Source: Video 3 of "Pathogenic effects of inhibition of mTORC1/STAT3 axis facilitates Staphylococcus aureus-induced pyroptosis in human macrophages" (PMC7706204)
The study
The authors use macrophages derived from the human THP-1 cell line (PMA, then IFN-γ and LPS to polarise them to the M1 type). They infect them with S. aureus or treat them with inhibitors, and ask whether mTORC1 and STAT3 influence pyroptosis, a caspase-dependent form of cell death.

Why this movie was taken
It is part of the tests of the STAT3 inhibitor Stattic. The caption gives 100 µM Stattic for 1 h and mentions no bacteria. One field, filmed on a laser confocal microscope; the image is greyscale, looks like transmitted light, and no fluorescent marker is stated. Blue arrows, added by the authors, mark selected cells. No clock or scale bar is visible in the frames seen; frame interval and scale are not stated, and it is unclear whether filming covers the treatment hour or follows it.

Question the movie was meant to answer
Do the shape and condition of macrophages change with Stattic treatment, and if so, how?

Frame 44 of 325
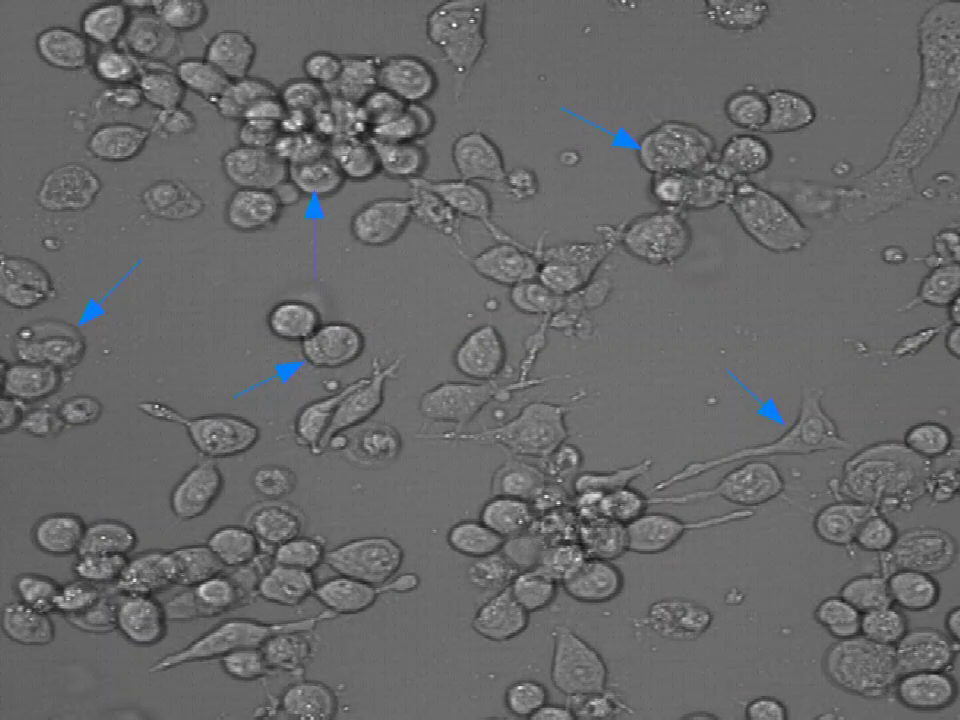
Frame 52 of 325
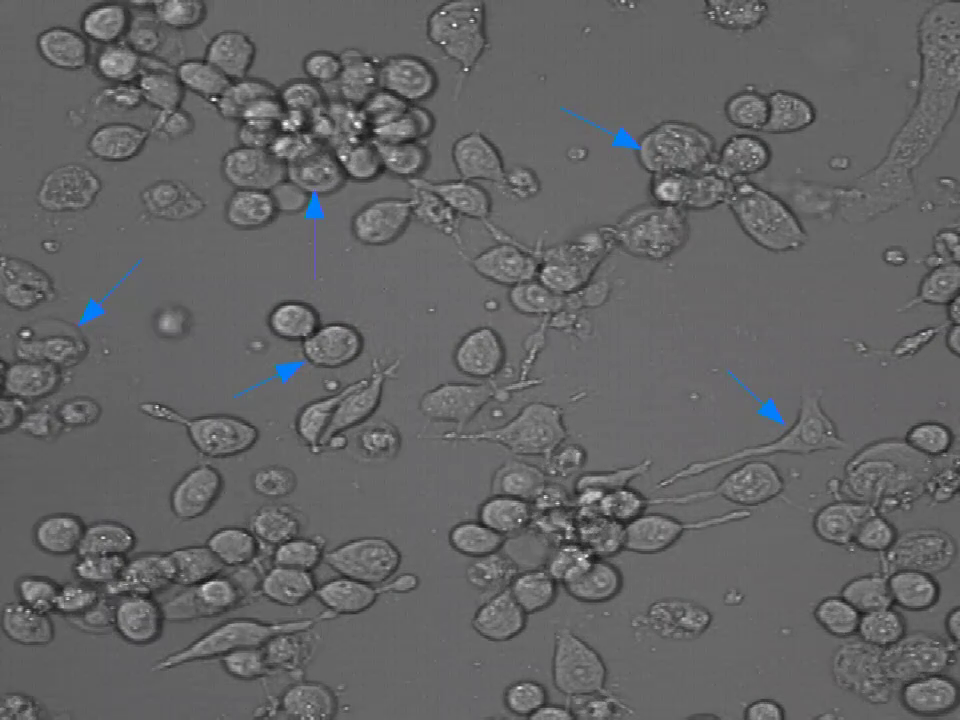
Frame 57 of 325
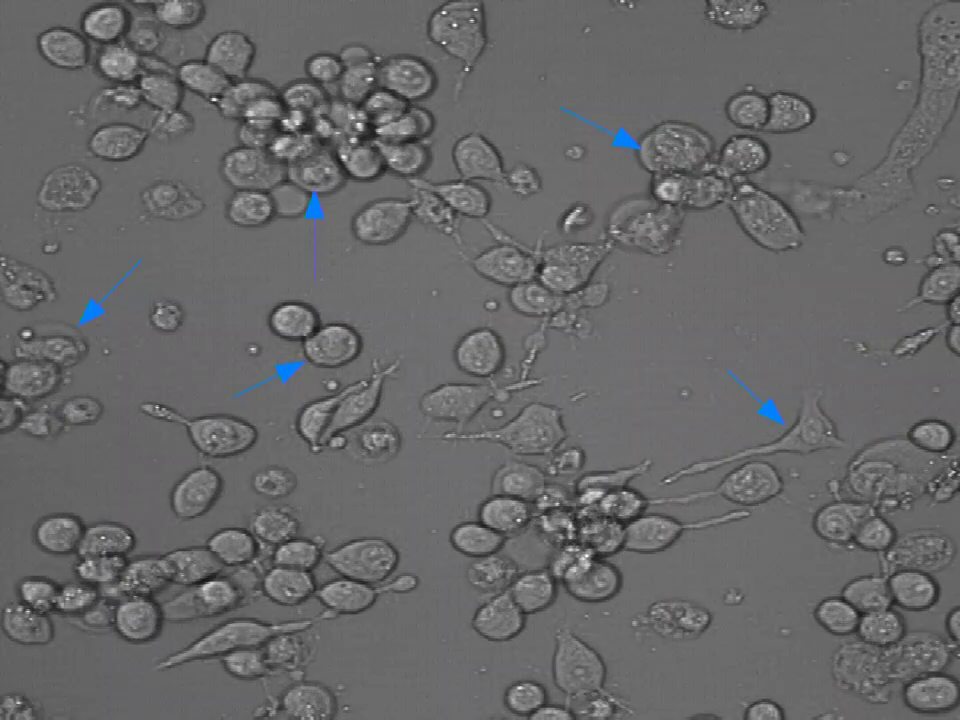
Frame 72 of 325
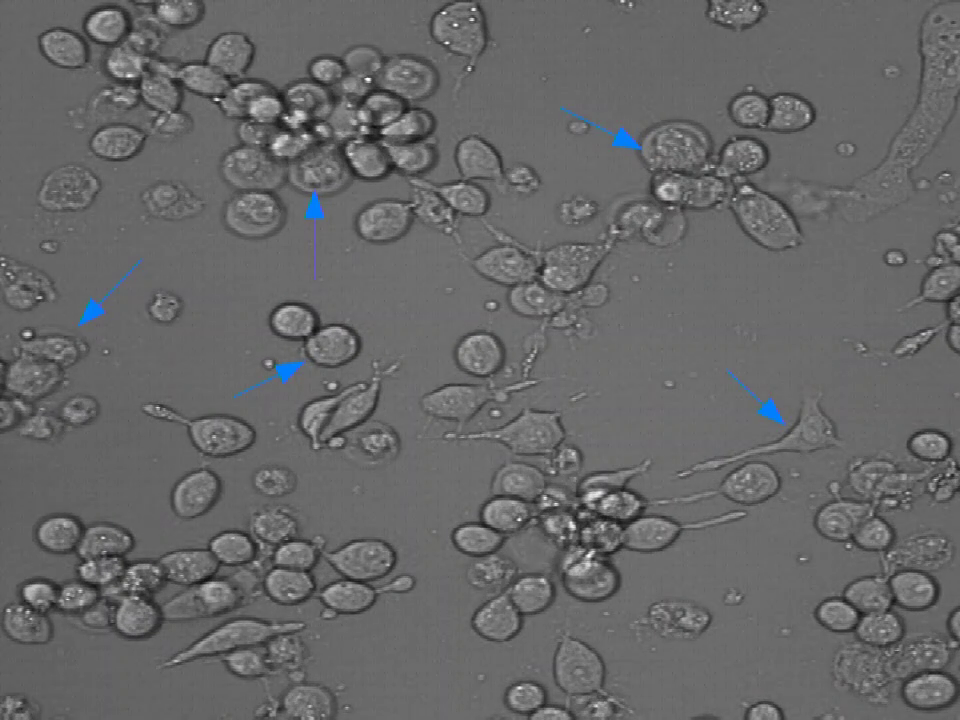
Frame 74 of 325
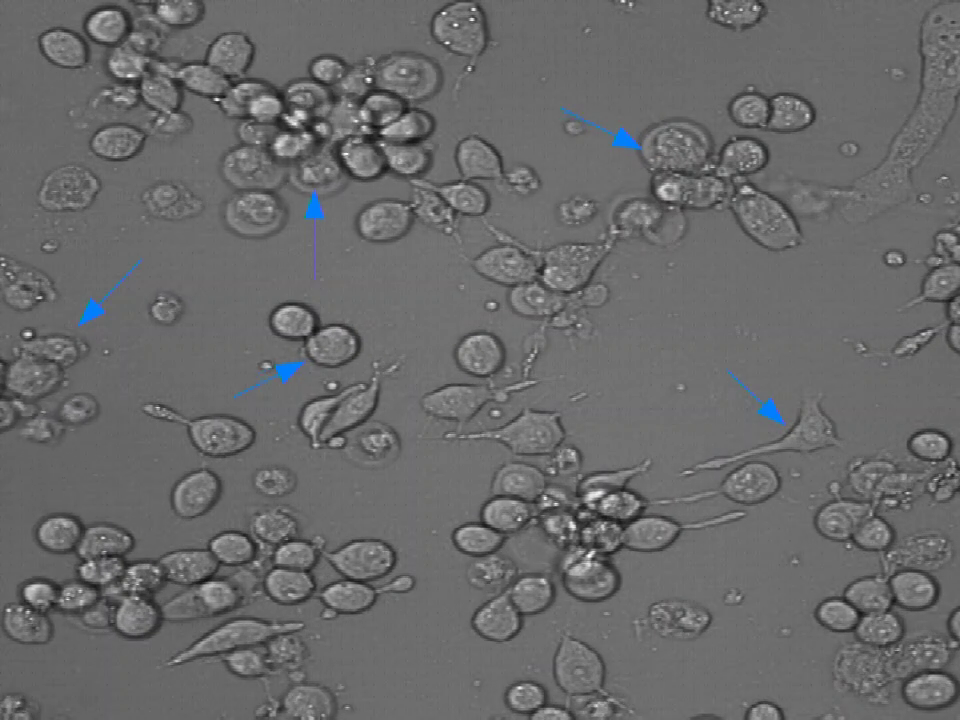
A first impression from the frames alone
Two optical classes of bleb, pale and refractile, with different delays before merging or lysis. Seen: the lobe beneath the upper cluster is pale, smooth and weakly bordered from the start, and within about 20 frames it merges into a swollen sphere that then fades. The central arrowed cell's lobes keep a sharp refractile border for about 90 frames. By frame 250 they have become one large, smooth, paler lobe, just before the merged sphere of frame 260 and the granular remnant of frame 269. Inference: lobe contrast may report cytosol concentration, so a switch from refractile to pale may mark onset of membrane permeability and predict lysis better than blebbing itself. The notes treat blebs mainly by shape, not by this difference. Lobe thickness and focus also affect contrast.

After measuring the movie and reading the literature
Larger bubbles on dying macrophages look paler
In six macrophages treated with the drug Stattic, larger membrane bubbles tended to look paler than smaller ones, but a pale bubble did not mark a cell about to burst: two of three cells with pale bubbles were still unburst when the movie ended.

The proposed predictor fails the test this movie allows. Among nine lobed cells chosen by eye, rupture or fading was reached by 1 of 3 with pale lobes and 2 of 5 with bright ones; one intermediate cell also faded. A top-edge cell carried a pale, strongly outlined lobe from frame 242 to the end, and a right-hand cell did so for about 70 frames. A bottom-edge cell kept a bright lobe for about 150 frames. Five fates lie beyond the last frame, so this is a count, not a survival analysis.

The two cells named by the first reader do differ. The lobe beneath the upper cluster is smooth and dim, and joins its cell at frames 61-62. The central cell's lobes are brighter, turn over, fuse at 248-252 and engulf the body before the rim collapses at 261-262. But the central cell's reported switch to pale is not borne out: its interior is +22 to +23 at 165-176 and +22 at 250, slipping to +17 to +18 by 252. Weak borders around the first lobe are partly shared with a non-blebbing neighbour, and that lobe is squeezed between cells.

In six cells with clean measurements, larger lobes tend to be paler (rho -0.75 over 37 repeated points; cell means p=0.07), and brightness is unrelated to rim depth. Two cells are brighter than their size predicts, and another bright lobe was excluded for overlap. Optics, dilution and lobe age cannot be separated.

One cell, at top right, shows a measured late change: brightness falls from +35 to about +3 over 278-284 as its lobe enlarges, recovers to +15 to +19, and the rim is lost at 291-292. The sampling point followed the lobe, so values are approximate. In three of four cells that ended, the lobe or a smooth margin spread round the body first; the fourth rounded up.

By eye, similar engulfment occurs in two cells of Video 4 and one of Video 2, with persistent lobes nearby in Video 4. There is no untreated movie.

Water entry, permeability, pyroptosis and STAT3 involvement are untested here. The source paper reports bubbles and lysis only. Swelling before sudden rupture is established in pyroptotic macrophages, and low density before lytic rupture in other cells. What remains is a modest descriptive trend and a single-cell lead.

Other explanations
(1) First reader's version, pale lobes are dilute or permeable and predict early lysis. For: A pale and quick; D changes 10 or so frames before rim loss; B looks smoother and paler by eye. Against: C and G pale and unburst for at least 83 and about 70 frames; outcomes 1 of 3 pale versus 2 of 5 bright; B's interior at 250 equals its value at 165-176. About 8%. (2) Purely optical (lens power, overlap, focus, confinement). For: size relation, A squeezed, neighbour rims differ by epoch, contrast reversed in Video 4. Against: D changes within a few frames beside a stable neighbour; E and F do not fit size alone. About 25%. (3) Two death programmes, mobile blebbing versus ballooning. For: B, D and H have mobile bright lobes. Against: B and D end as swollen spheres like A. About 8%. (4) Held frames and compression: explain stepped timing only; below 2%.

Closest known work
Nearest opened: PMC6294780, pyroptotic mouse macrophages swell from about 13 min before rupture, balloon-like protrusions accompany loss of integrity, ion flux precedes dye entry. Same: swelling first, sudden rupture last. Differs: membrane dye and Sytox, no lobe contrast, other triggers. Also opened: PMC6994697, quantitative phase imaging finds blebbing high-density cells and low-density cells before rupture. Differs: whole cells of prostate lines, not single lobes. Left as new: only a descriptive size-brightness trend for lobes in 6 Stattic-treated cells, and one cell (D) with a measured late change. Abstract openings only: PMC8293990 (osmotic swelling and blebbing), PMC11174527 (holographic tomography of cell death), PMC7948742 (STAT3-independent effects of Stattic).

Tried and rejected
Full-circle rim depth and fixed-disc interiors are contaminated by overlaps, arrows and lobe turnover; D, H, I and several points of B, C, E, F and G were dropped after inspection, so the pooled correlation is exploratory. B's arc trace jumps between lobes (33 to 57) and E's is noisy; not used for trends. The disc meant to catch B's change straddled the rim (SD 17-36 at 236-246). Radius is confounded with lobe age. C's interior rises again to +11 at 325 with no size change. My first reading that B and D both switch was withdrawn for B after checking the numbers. No survival test: four ended cells. Movies 2 and 4 were judged by eye.

